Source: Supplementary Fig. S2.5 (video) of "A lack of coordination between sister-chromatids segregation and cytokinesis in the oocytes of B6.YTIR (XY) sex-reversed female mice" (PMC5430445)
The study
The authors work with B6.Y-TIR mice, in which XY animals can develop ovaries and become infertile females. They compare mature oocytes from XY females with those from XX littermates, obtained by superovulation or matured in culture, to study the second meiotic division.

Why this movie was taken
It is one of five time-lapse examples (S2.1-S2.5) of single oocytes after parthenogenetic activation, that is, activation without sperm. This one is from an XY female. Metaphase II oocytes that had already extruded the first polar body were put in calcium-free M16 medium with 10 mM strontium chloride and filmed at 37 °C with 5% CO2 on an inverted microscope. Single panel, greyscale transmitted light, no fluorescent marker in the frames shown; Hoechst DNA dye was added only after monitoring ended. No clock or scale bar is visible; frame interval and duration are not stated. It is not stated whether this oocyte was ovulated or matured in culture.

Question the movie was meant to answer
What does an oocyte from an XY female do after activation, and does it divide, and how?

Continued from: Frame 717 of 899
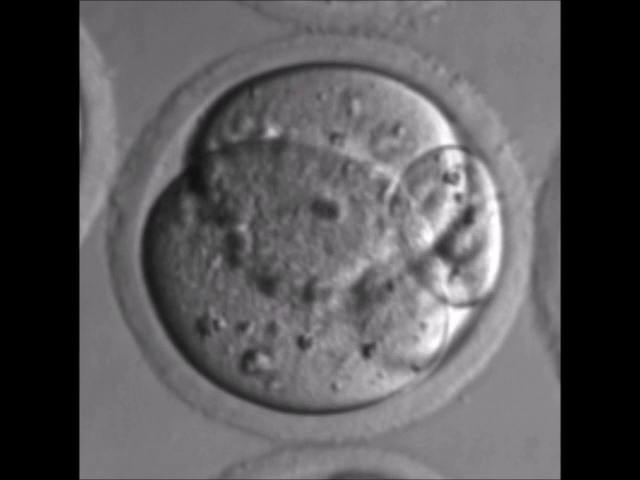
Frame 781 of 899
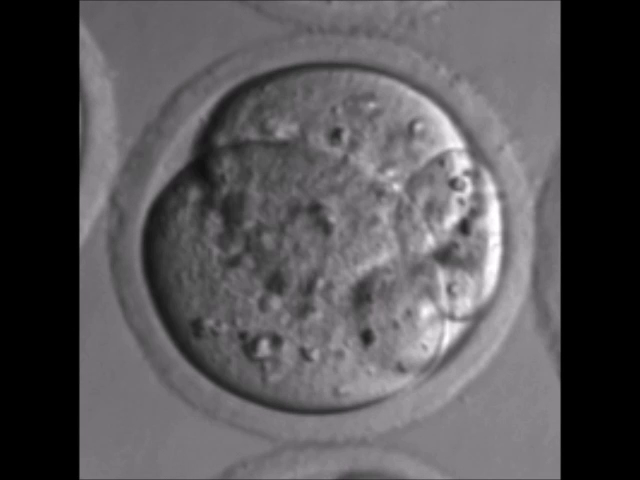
The two daughters keep their unequal-looking but stable form, so the cleavage has now outlasted the contractile phase and actomyosin is mostly holding shape rather than remodelling it. The far-side notch persists. The line between the cells stays crisp next to it but fades toward the polar body late on, perhaps because the surfaces tilt or focus shifts.

The cytoplasm is more active. The compact patch in the overlap becomes irregular, then spreads into an arc beside a paler area, while neighbouring inclusions scatter and the cytoplasm coarsens. Mobile organelle clusters explain this best; organelles gathering around a forming nucleus is possible, but no nuclear envelope or nucleoli can be made out.

The polar body's upper lobe extends downward over the lower daughter's edge. A compartment seems to appear in it below a dark band, but the line that closes this off runs on beyond the polar body as the lower daughter's own margin, so it is probably overlap rather than a new division. The rounded domain beneath, probably the polar body's lower lobe, first shows a clearer inner edge and then blurs.

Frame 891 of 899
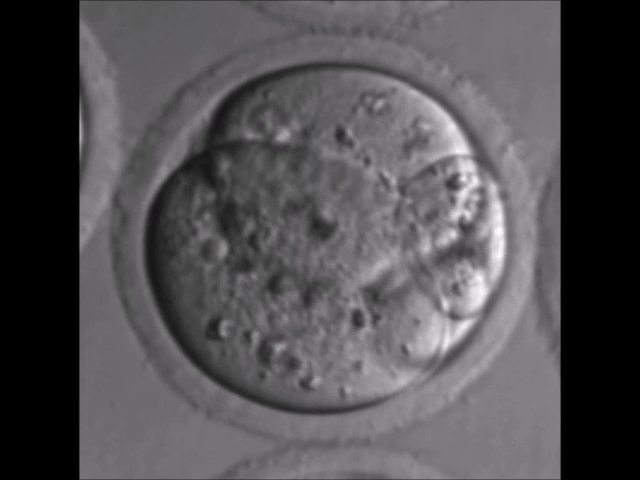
The two large daughters end the movie still separate, so this activated egg has divided deeply without returning to a single cell or clearly budding a small second polar body. Their boundary keeps its course, and small inclusions line up where it should continue toward the polar body. The far notch becomes slightly shallower, as expected if the daughters are pressing together.

The polar body's upper lobe shows one almost continuous outline midway, with the dark band only crossing its interior, which suggests a single rounded body overlying the daughters' edges. Its outline later becomes less distinct, and inclusions cluster in its lower part. The separate lobe beneath it is still there, so the polar body remains in two parts, although division and fragmentation are still indistinguishable.

Organelles keep regrouping: the patch in the overlap becomes compact again. Near the far notch, a smooth, round, well-outlined body about a tenth of the original egg's diameter comes into view and stays for much of the interval before losing its outline, with a smaller ring beside it. Such a lasting body could be a nucleus or a vacuole. It shows no nucleoli and carries no DNA label, so neither pronuclear formation nor chromosome separation is established, although the division makes meiotic exit likely.

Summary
Strontium raises calcium in place of sperm; in normal mouse eggs this releases Emi2's block on the APC/C, so sister chromatids separate and a peripheral spindle directs actomyosin to pinch off a small second polar body. This XY egg lay beside an unusually large first polar body, about a fifth of the egg's projected area, and stayed undivided and quiet until about frame 177. By frame 221 the polar body had slid over the egg's edge and become dented. It cleaved into two apparent lobes from about frame 241, just before contraction spread over the egg from frame 259. The egg raised transient lobes, then formed a deep furrow (frames 295-351). This furrow swung and bowed around frame 397, reached both margins by frame 423, and a single cleft replaced the scalloped far side by about frame 447. Two large, overlapping daughters then rounded up and persisted to frame 891, while their organelles kept regrouping. Actomyosin probably drove these shape changes. Calcium, spindle and chromosomes were never visible. Real time is unknown: the file holds about 98 separate images, each repeated for about nine frames, so short pauses in it mean nothing.

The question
The movie answers partly. This XY egg responds after activation and appears to divide deeply into two large cells, instead of budding a clear, small second polar body. Frame 351 shows the developing furrow, frame 507 the two-cell form with a far-side cleft, and frame 891 its persistence. If the shadowed edge inside the lower cell is the upper cell's margin, the upper daughter has roughly three quarters of the lower one's projected area. In two companion movies, S2.1 and S2.3, a small cell appears at the egg's edge instead, but which genotype those eggs had is not stated here. A deep or displaced spindle would explain the division, but it is unseen; in earlier work, XY oocytes matured in culture had aberrant metaphase II spindles and failed in the second division after fertilisation (PMC3391287). The movie cannot show whether chromosomes separated, whether cytokinesis sealed, or whether XX eggs differ. A fold or fragmentation is unlikely but not excluded.

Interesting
First, the polar body seems to divide slightly before the egg contracts (frames 241-277). Its lower lobe can be followed, partly overlapping the egg, to the end of the movie. Its large size may have left it enough cytoplasm and meiotic machinery to respond to strontium. I am fairly confident of the two lobes, less so of true division; live imaging of DNA, spindle and membrane would separate it from fragmentation.

Second, the egg contracts over much of its surface and its furrow moves before settling (frames 277-447). The spindle may have lain deep from the start, or it may have left the cortex after activation: in normal mouse eggs with Cdc42 blocked, cytokinetic contraction pushes the anaphase II spindle inward (PMC8448345), and in meiosis I spindles that fail to move out after anaphase onset give near-symmetrical cleavage (PMC6168559). The remodelling is clear, its cause a guess. Imaging spindle, active RhoA and myosin together, and testing whether a ROCK inhibitor keeps the spindle at the cortex, would tell these apart.

Third, ring-like or smooth round bodies appear in the daughters late on: briefly near the far cleft around frames 661-680, and most clearly there from about frame 791 to 855. They could be nuclei or vacuoles. Confidence is low; labels for DNA and nuclear envelope in three-dimensional time-lapse would decide.

